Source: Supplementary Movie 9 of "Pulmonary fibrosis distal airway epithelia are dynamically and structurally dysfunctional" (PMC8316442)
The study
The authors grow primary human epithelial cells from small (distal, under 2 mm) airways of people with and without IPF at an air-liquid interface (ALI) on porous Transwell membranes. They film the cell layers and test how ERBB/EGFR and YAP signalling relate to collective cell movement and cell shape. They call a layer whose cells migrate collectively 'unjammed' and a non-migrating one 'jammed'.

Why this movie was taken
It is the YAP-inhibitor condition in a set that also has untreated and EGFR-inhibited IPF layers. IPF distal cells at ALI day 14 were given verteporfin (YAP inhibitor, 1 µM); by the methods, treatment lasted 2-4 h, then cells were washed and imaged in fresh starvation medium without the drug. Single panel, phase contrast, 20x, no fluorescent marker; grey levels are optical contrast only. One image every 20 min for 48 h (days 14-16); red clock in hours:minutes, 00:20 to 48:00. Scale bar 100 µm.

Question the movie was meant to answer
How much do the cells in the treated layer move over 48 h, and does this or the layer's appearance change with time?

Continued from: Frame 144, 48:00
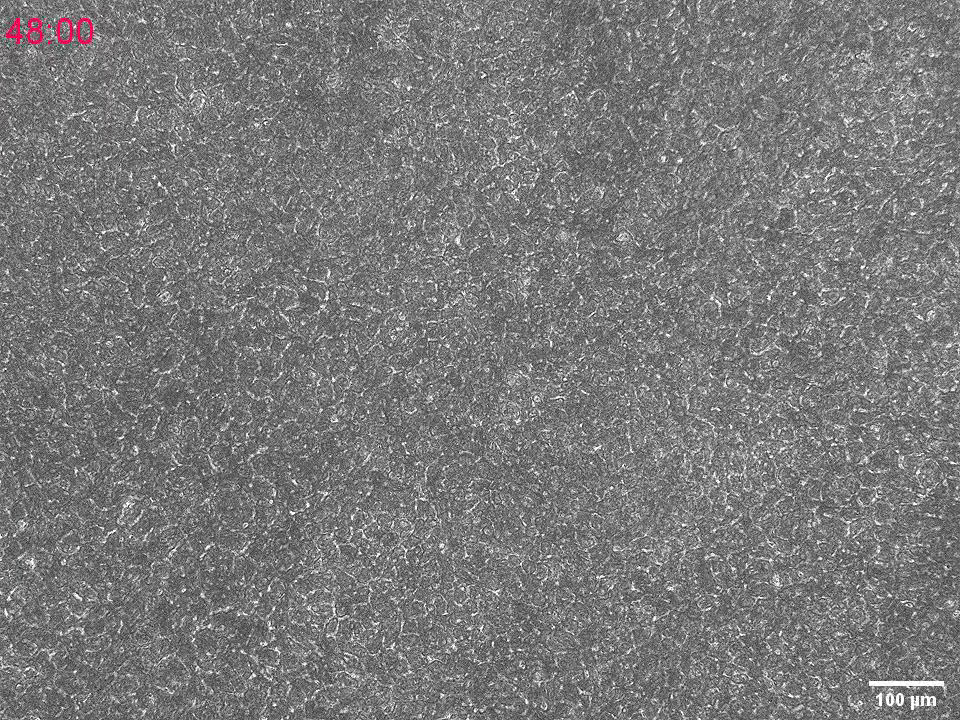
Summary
Distal airway cells from an IPF lung form a junction-coupled sheet, normally renewed by basal progenitors. Crowding and adhesion can cage each cell among its neighbours; YAP, a mechanically sensitive co-activator, can promote spreading, growth and motility. Here the layer was briefly exposed to verteporfin, washed and followed for 48 h.

At 00:20 the sheet was confluent and finely textured. Between about 01:20 and 03:00 curved outlines appeared, most strongly in the darker patches, while the whole field shifted rigidly by several micrometres as stage or membrane settled. Allowing for a slow dimming of the field, the outlines then held roughly steady until about 22:00, softened between about 23:00 and 26:00, and weakened slowly to 48:00. Apical doming and flattening could explain this; focus may contribute.

Granular patches a few cells wide came and went in place, lasting from hours to more than 24 h. Several thinned to lines meeting at one point, as borders can after an extrusion. A double-rimmed oval appeared for under an hour near 30:00, probably a shed cell or mucus on the surface. No gap opened and no swirl developed, so the sheet behaved as a caged, sealed layer whose surface kept remodelling.

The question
The treated layer shows almost no collective movement over 48 h, and this does not visibly change. Once rigid shifts of the field are removed, cell-sized regions move by a median of about 1-2 µm in five to six hours, and no sampled region moved by more than about 6 µm. The same kind of tracking finds the untreated IPF layer streaming by roughly 15-25 µm every 20 minutes, and the untreated non-IPF layer shifting by a median of about 2.5-4.5 µm over five to six hours. The treated IPF layer is thus at least as still as a layer called jammed. Appearance does change: outlines emerge by 03:00 and soften after about 23:00.

The movie answers both parts well for the visible surface pattern, which stays recognisable over six-hour intervals and so argues against widespread neighbour exchange. Isolated exchanges could be missed, basal cells cannot be followed separately, and some fixed bodies could be debris. The comparison supports a role for the inhibitor, but with one field per condition and YAP-independent effects of verteporfin known in other cells (PMC5438678), it does not prove that YAP loss caused the stillness.

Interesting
First, outlining is strongest in the darker patches and spreads within two hours. Both untreated layers also sharpen over their first two hours, so the wash, medium change, warming or focus may drive part of it, without need of the drug. I am fairly sure of the uneven onset, unsure of its cause. Vehicle-washed wells with live confocal height maps and junction markers would test it.

Second, some granular patches turn into lines converging on a point; one below centre does so between about 14:00 and 18:00, and a starburst near the lower edge lasts more than 24 h. In other epithelia neighbours close beneath an extruding cell by crawling and by contracting an actomyosin ring (PMC7810754), which could leave such a pattern. I am confident of the change in form but not of extrusion, because surrounding borders show no measurable inward movement, and mucus could gather in the same way. A caspase reporter, live mucin labelling and apical-wash collection would separate these.

Third, a ring about 40 µm across at the right edge stays in one place from about 28:00-30:00 to nearly 48:00 while its rim breaks and re-forms, and an upper-left site is active twice, many hours apart. Small cell groups may dome repeatedly as mechanical units while staying caged. This is tentative, since mucus could make the same rim. Live ZO-1 and membrane imaging, then local laser ablation of junctions, would test for shared tension.

